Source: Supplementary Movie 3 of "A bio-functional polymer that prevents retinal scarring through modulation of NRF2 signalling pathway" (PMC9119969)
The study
The authors test how a synthetic thermogelling polymer, poly(CEP) (made of PEG, PPG and PCL blocks), affects retinal pigment epithelial (RPE) cells, in a rabbit model of scarring after retinal detachment surgery and in cultured cells. In culture medium above a threshold concentration the polymer forms micelles.

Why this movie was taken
It belongs to a culture model of retinal scarring. RPE cells derived from human embryonic stem cells (H9 line) are seeded at 50,000 cells/cm² in uncoated wells; 16–20 h later the medium is replaced with medium containing TNF-α and TGF-β1 (10 ng/mL each, together called TNT). Here the medium also contains 1 wt% poly(CEP). Another movie shows TNT alone. Single panel, phase contrast, no fluorescent marker, IncuCyte ZOOM time-lapse at a fixed position. The paper states imaging every 1–2 h for 72 h; the file has 31 frames, so the exact frame interval is uncertain. No clock or scale bar is visible in the first and last frames.

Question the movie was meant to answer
How do the shape, number and arrangement of RPE cells change over time with TNT and the polymer together?

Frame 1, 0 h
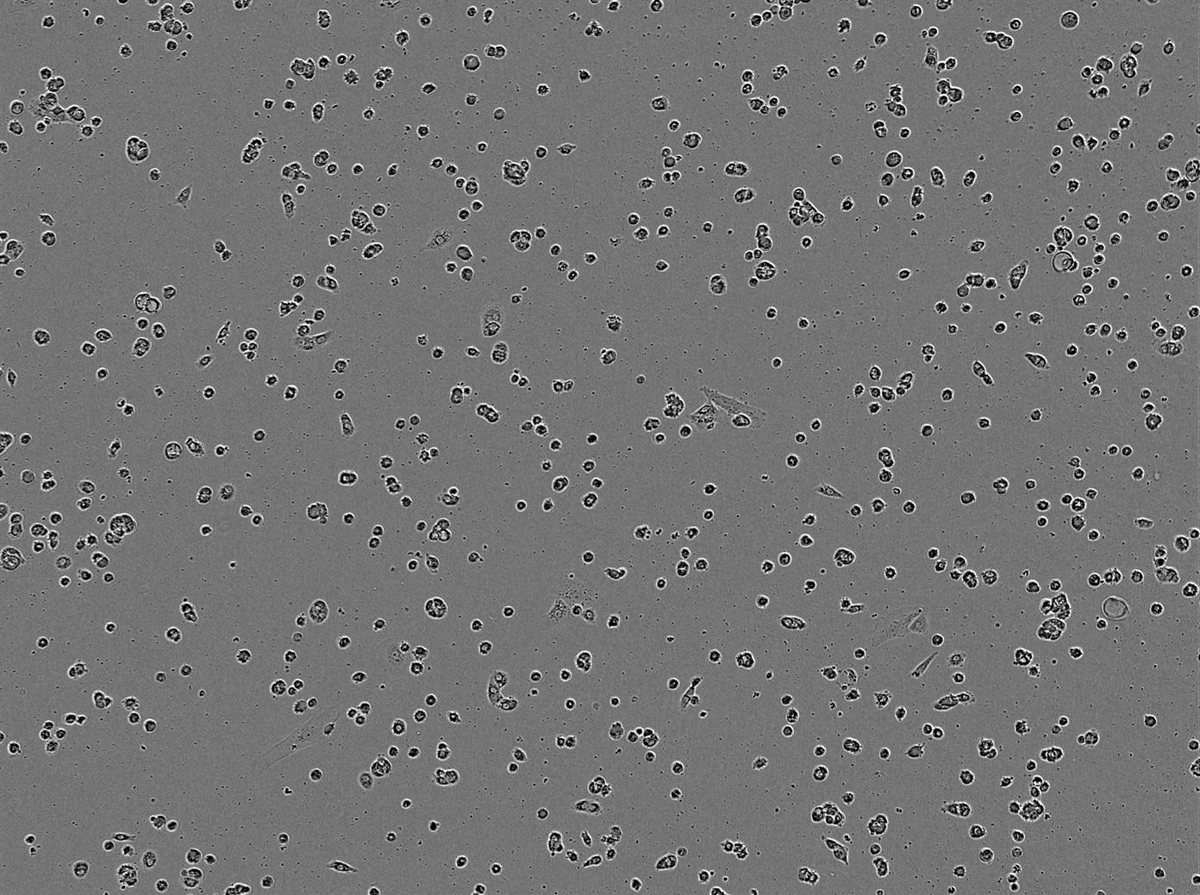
Retinal pigment epithelial (RPE) cells normally form a quiet, polarized sheet under the photoreceptors, held in place by tight and adherens junctions and a basement membrane. When detachment or dissociation breaks those contacts, RPE cells can flatten, migrate, proliferate and turn mesenchymal. In other work, TGF-β1 drives this transition through SMAD signalling and TNF-α reinforces it through NF-κB, ending in contractile, matrix-rich membranes. Here stem-cell-derived RPE cells receive both cytokines on uncoated plastic together with poly(CEP), whose micelles are far too small to resolve, so the movie asks whether the cells still take that path.

At the start the cells are an unconnected population that has barely engaged the substrate. Most are compact, strongly refractile spheres, single or in small clumps, with wide bare gaps and no epithelial sheet. The clumps may be remnants of incomplete dissociation or early cell-cell adhesion. A minority have attached more firmly, as short spindles or a few thin, widely spread cells, showing that the plastic permits spreading. Many rounded cells are probably still attaching after seeding without a matrix coat, but some may be dying or dead; phase contrast alone cannot separate these. The fine particles between them are probably cell debris, perhaps including released pigment granules.

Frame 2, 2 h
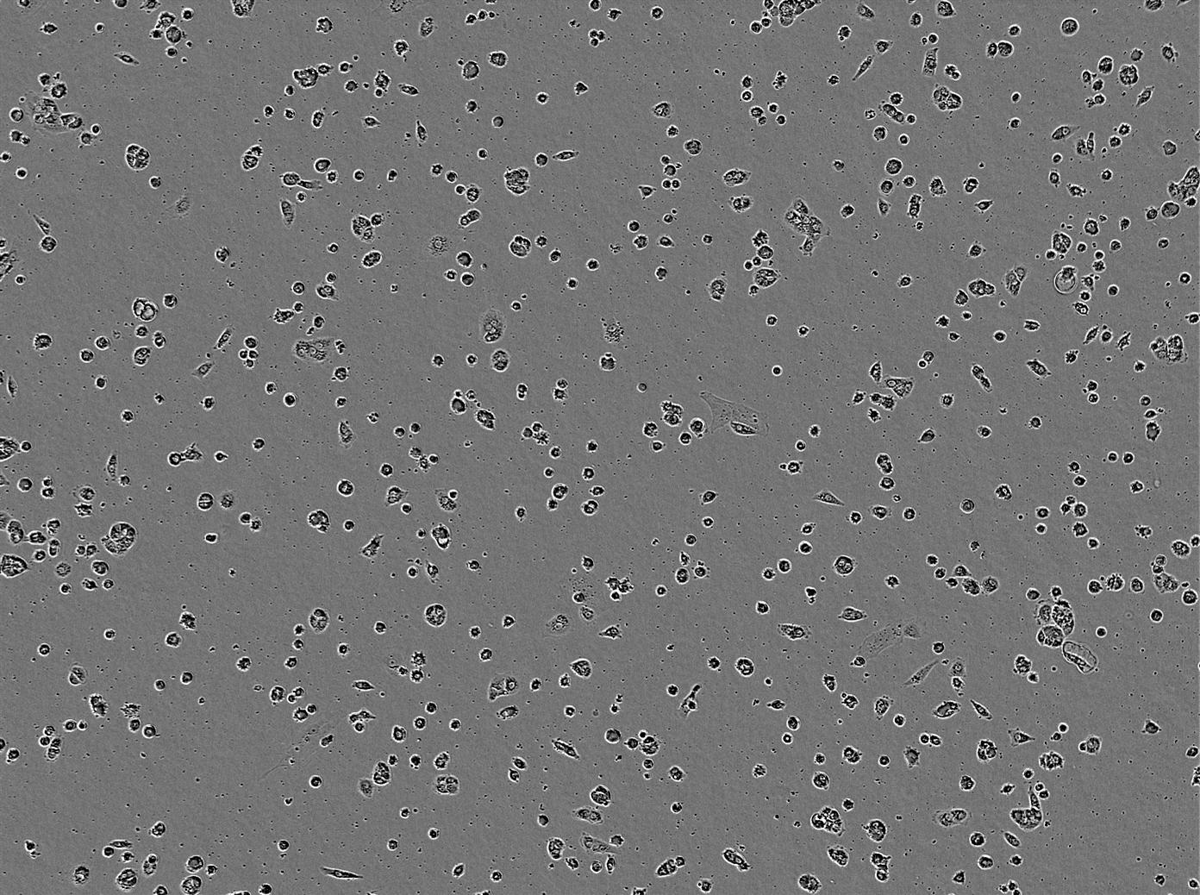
The RPE cells are moving from loose attachment to active spreading, so many of the spheres seen at the start were alive and poly(CEP) has not blocked their adhesion. Formerly smooth, round cells now have ragged, spiky margins, and some have stretched into short spindles with tapered ends. Actin-driven protrusions are probably probing the plastic and gaining hold through integrins on adsorbed or self-secreted matrix, although blebbing in dying cells could roughen some outlines too.

Several clumps flatten together, their refractile halos weakening as individual cells and probable nuclei become visible within small islands. Their cells therefore remain in contact while spreading, though this does not show that mature junctions have formed. Most cells stay near their starting positions, with no obvious change in number, and many remain round. A change this quick is more likely continued attachment than a completed mesenchymal transition, which needs new gene expression; spindle shape alone cannot establish it.

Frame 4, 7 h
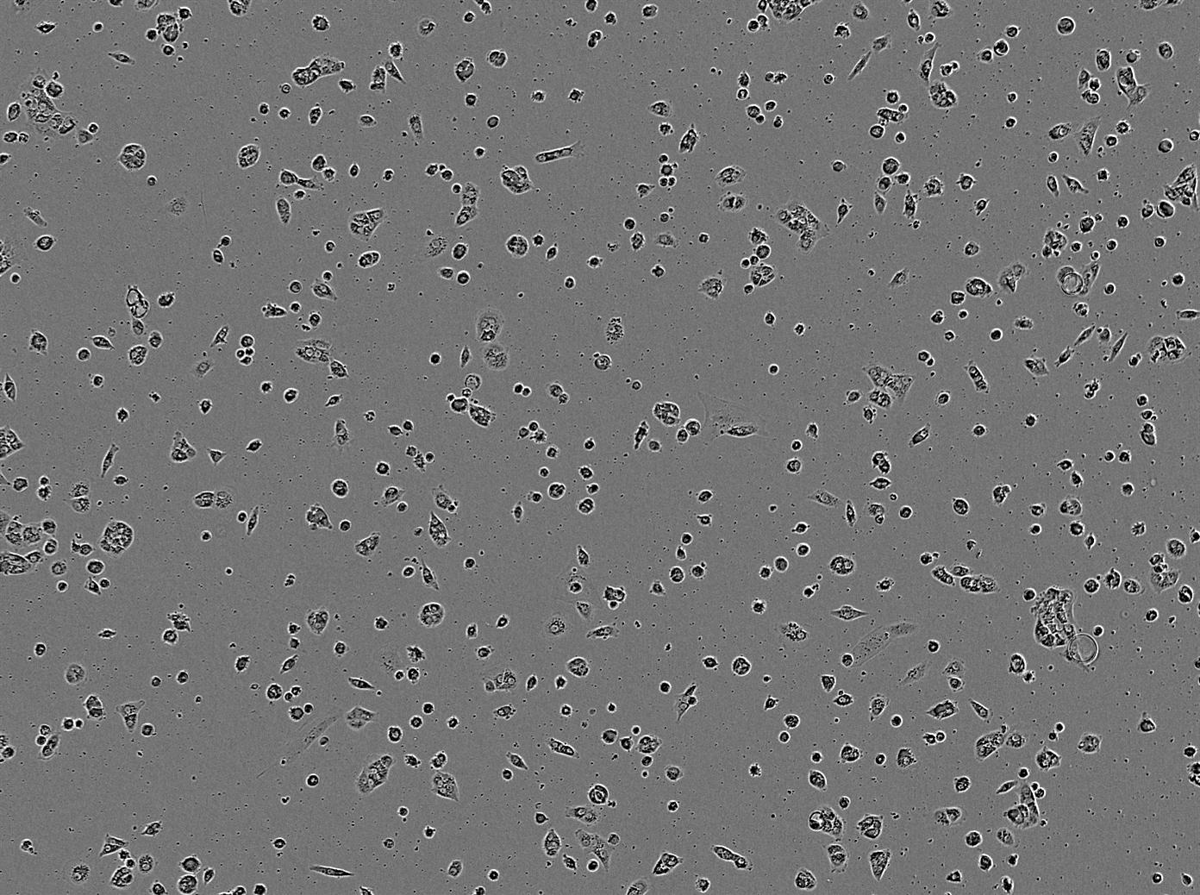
The RPE cells continue to spread, but slowly and unevenly. More single cells have become short spindles or polygons with pointed margins, while many others stay round, so the population is splitting into cells that grip the plastic and cells that have failed to, or not yet begun. Probably the spreaders have built integrin adhesions and actin tension; persistently round cells may lack adhesion or be dying.

Clumps flatten as units. In the large cluster, bulging cells sink into a flatter, granular island, and the spindle cell lying within a thin, ring-like outline at 2 h is drawn out against the island's edge by 7 h, leaving the ring nearly empty. The ring could be a fluid-filled bleb or vacuole, but its origin is unclear. Contact is thus kept or gained locally, with little scattering.

Cells barely migrate, and no clear division or rise in number appears. Fine particles between the cells stay about as dense as at the start, so there is no sign of a wave of cell breakdown. Mesenchymal conversion remains unproven.

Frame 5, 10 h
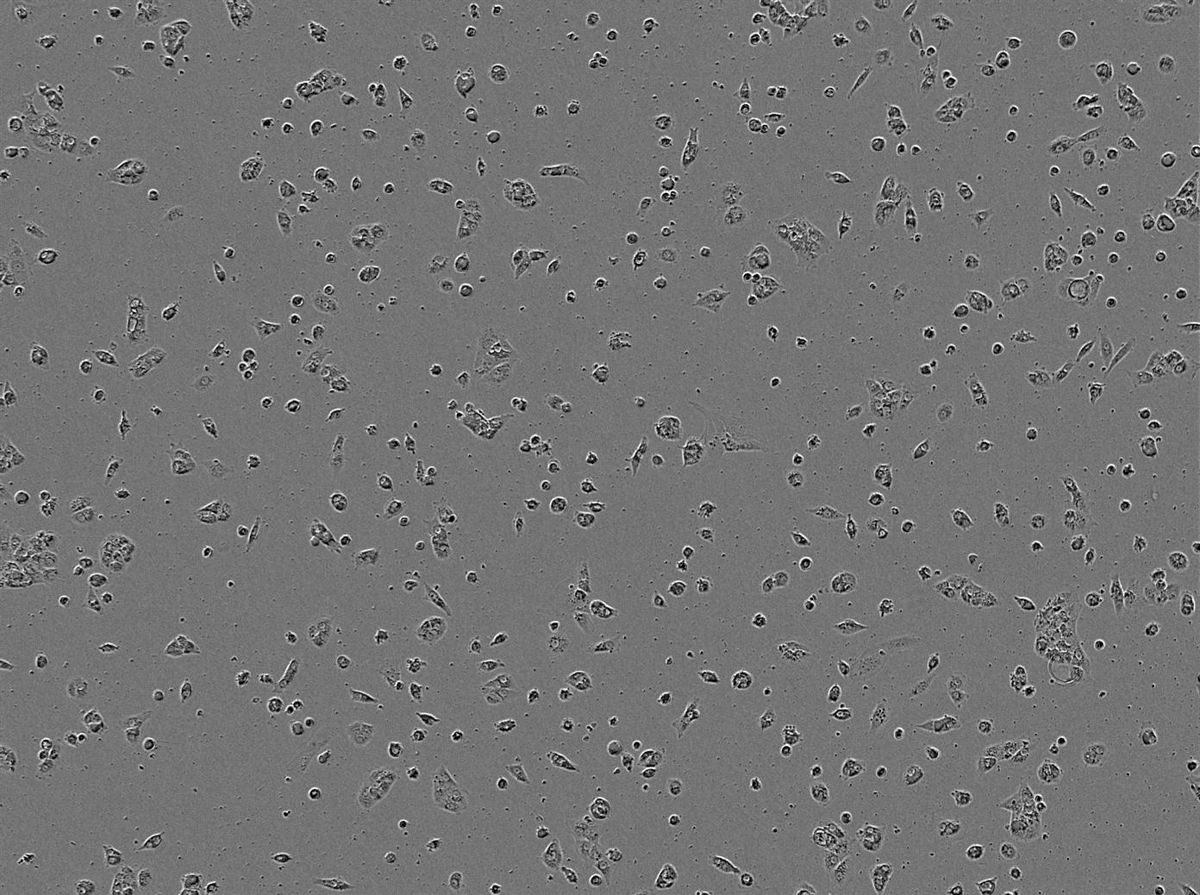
Spreading now takes hold in many of the clumps, which behave as small adherent islands. Compact, refractile groups flatten into broader, granular patches with individual cells visible. One nearly spherical group has pulled out into a tapered shape, and neighbouring cells near the centre now form a single patch. Adhesion to the plastic is probably overtaking the cortical tension that kept these groups round, while cell-cell contacts hold their members together. Part of the weaker halos may be focus, but that would not reshape outlines.

A cell or small group with large clear compartments has stretched into a flat, elongated form with smaller ones, so vacuolation here did not mean death. The ring beside the large island is now tucked under its edge and is slightly wider than at 7 h, so this probably fluid-filled compartment has not drained, even as the cells around it flatten.

Single cells lag: some thin out or lengthen, but many stay small and round. Displacements remain short and I see no clear division, so the islands gain area mainly by spreading and local joining. Neither scattering nor a continuous epithelium has appeared.

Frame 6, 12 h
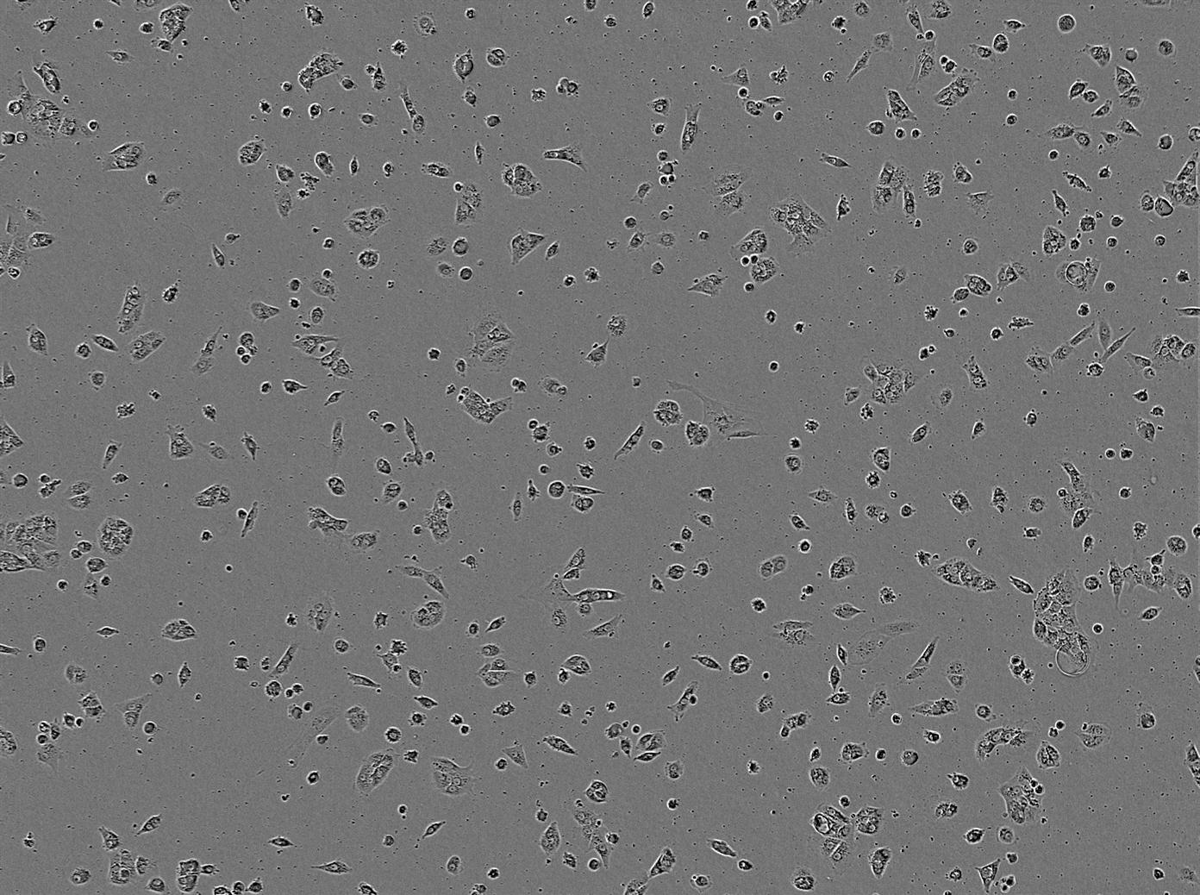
The RPE cells now add elongation and local movement to simple flattening, and the small adherent groups keep consolidating. Several single cells draw out into longer, smoother spindles. One spindle has come to touch a round neighbour, and another now reaches a small group. Two touching cells have become one triangular patch, while the V-shaped island fills in and broadens. Actin protrusion with new integrin adhesions probably pulls margins outward, and cadherin contacts may hold cells where they meet, though no junctions are visible.

Spreading is reversible. The spiky group beside the large, thin, spread cell has rounded up, as has one smooth oval cell. Contractility may briefly exceed adhesion here; preparation for division or early death is also possible.

Many cells remain round, and I see no clear division. The ring at the large island persists at about the same size, with granular cytoplasm now lying across part of it, which fits a compartment held within or against a living cell. Spindles fit cytokine-driven conversion but also ordinary spreading.

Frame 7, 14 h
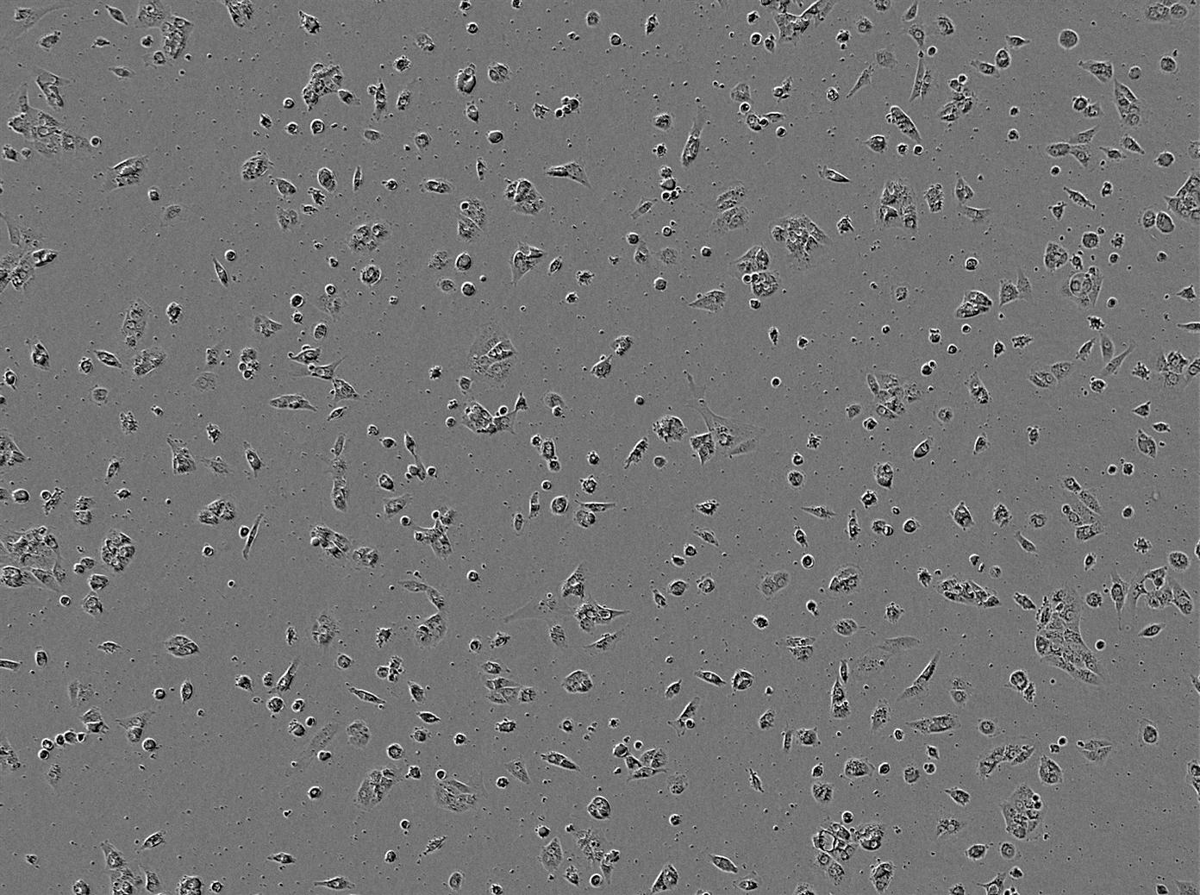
The RPE cells shift from passive flattening to active edge protrusion, and contacts become more changeable. Several islands lose smooth outlines and put out pointed extensions: one small cluster has turned star-shaped, and the V-shaped island now sends long, thin processes from its corners. A compact group of about three cells loosens into separate angular cells that overlap or touch only at their ends, and an elongated pair splits into a ragged cell and a thin, flat one. Elsewhere, a round cell stretches toward a spindle neighbour to form a short chain. Rac- and Cdc42-driven actin protrusion, probably with more traction on the plastic, could be competing with cell-cell adhesion. Loosening contacts fit early cytokine-driven conversion but do not prove it.

The group that had rounded beside the large, thin cell has spread again and now abuts it, arguing against death there. The ring at the large island is gone, perhaps a collapsed or ruptured bleb. Many cells stay round, and no clear division appears.

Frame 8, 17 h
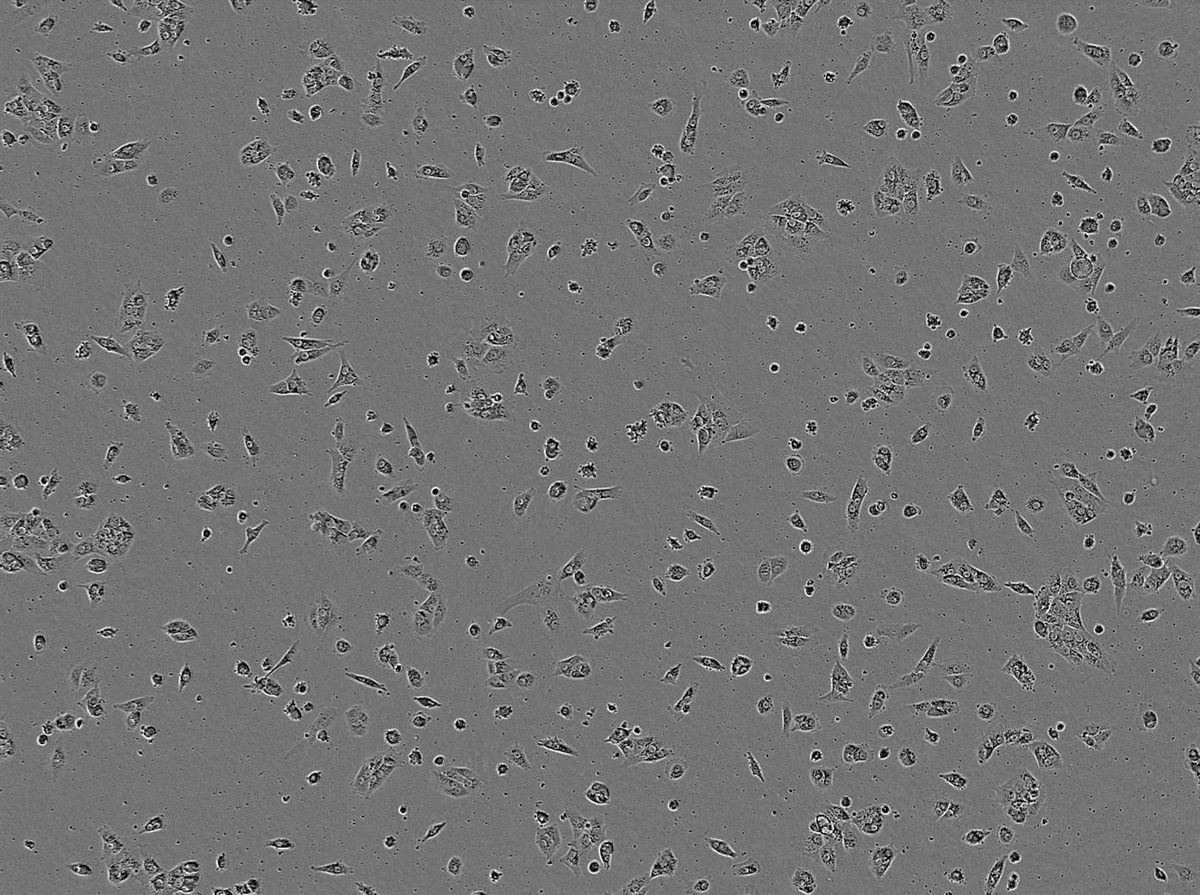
The RPE cells put much of this interval's protrusion into joining up as well as spreading, so islands grow and link. A compact, lobed clump near the large island at the left edge has flattened into a broad granular patch, and an intervening cell now nearly bridges the two. Another clump and its formerly separate neighbour form one chain ending in an angular cell, while a ragged, branched group has settled into a smoother, flat island. Probably protrusions bring neighbours into touch, then cadherin adhesion and substrate traction hold them there. The contact loosening I stressed at 14 h therefore looks more like local rearrangement than steady scattering.

Flattening also exposes nuclei and cell boundaries inside several groups, so newly distinct cells need not mean division. Single cells still diverge: one round cell has become star-shaped, one spindle has shortened and thickened, and many stay round. Mixed polygons and spindles show neither a uniform mesenchymal shift nor a restored epithelium.

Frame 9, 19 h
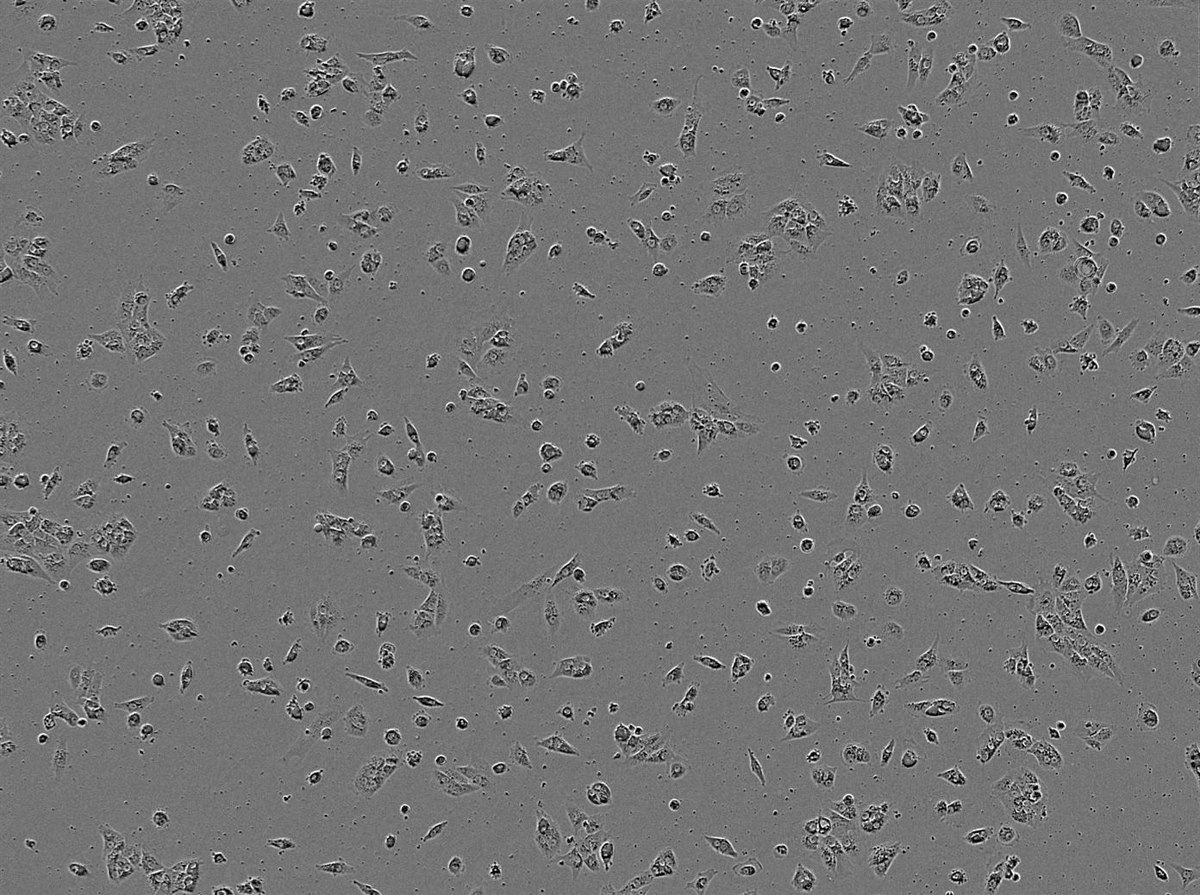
The RPE cells keep building islands from neighbours, while individual edges extend and retract, so this is turnover of adhesion more than steady spreading. In the left half of the field, two stacked islands and the spindle beside them are now in contact as one irregular patch, and a nearby pair of elongated cells has closed the gap between them. Cadherin contacts probably hold such groups once protrusions meet, though junctions are not visible.

Some cells extend broad, thin margins: a round, isolated cell has put out a one-sided veil, and the group at the left edge fans out. Such veils are probably Rac-driven lamellipodia, and the one-sided one suggests early front-rear polarity. Other cells pull back: a triangular patch has contracted into a compact oval, and a spiky single cell has rounded up, perhaps because contractility outpaced adhesion, although early death is possible.

Net displacement stays small, and I see no clear division. The bare plastic remains wide, with neither a sheet nor uniform spindle conversion.

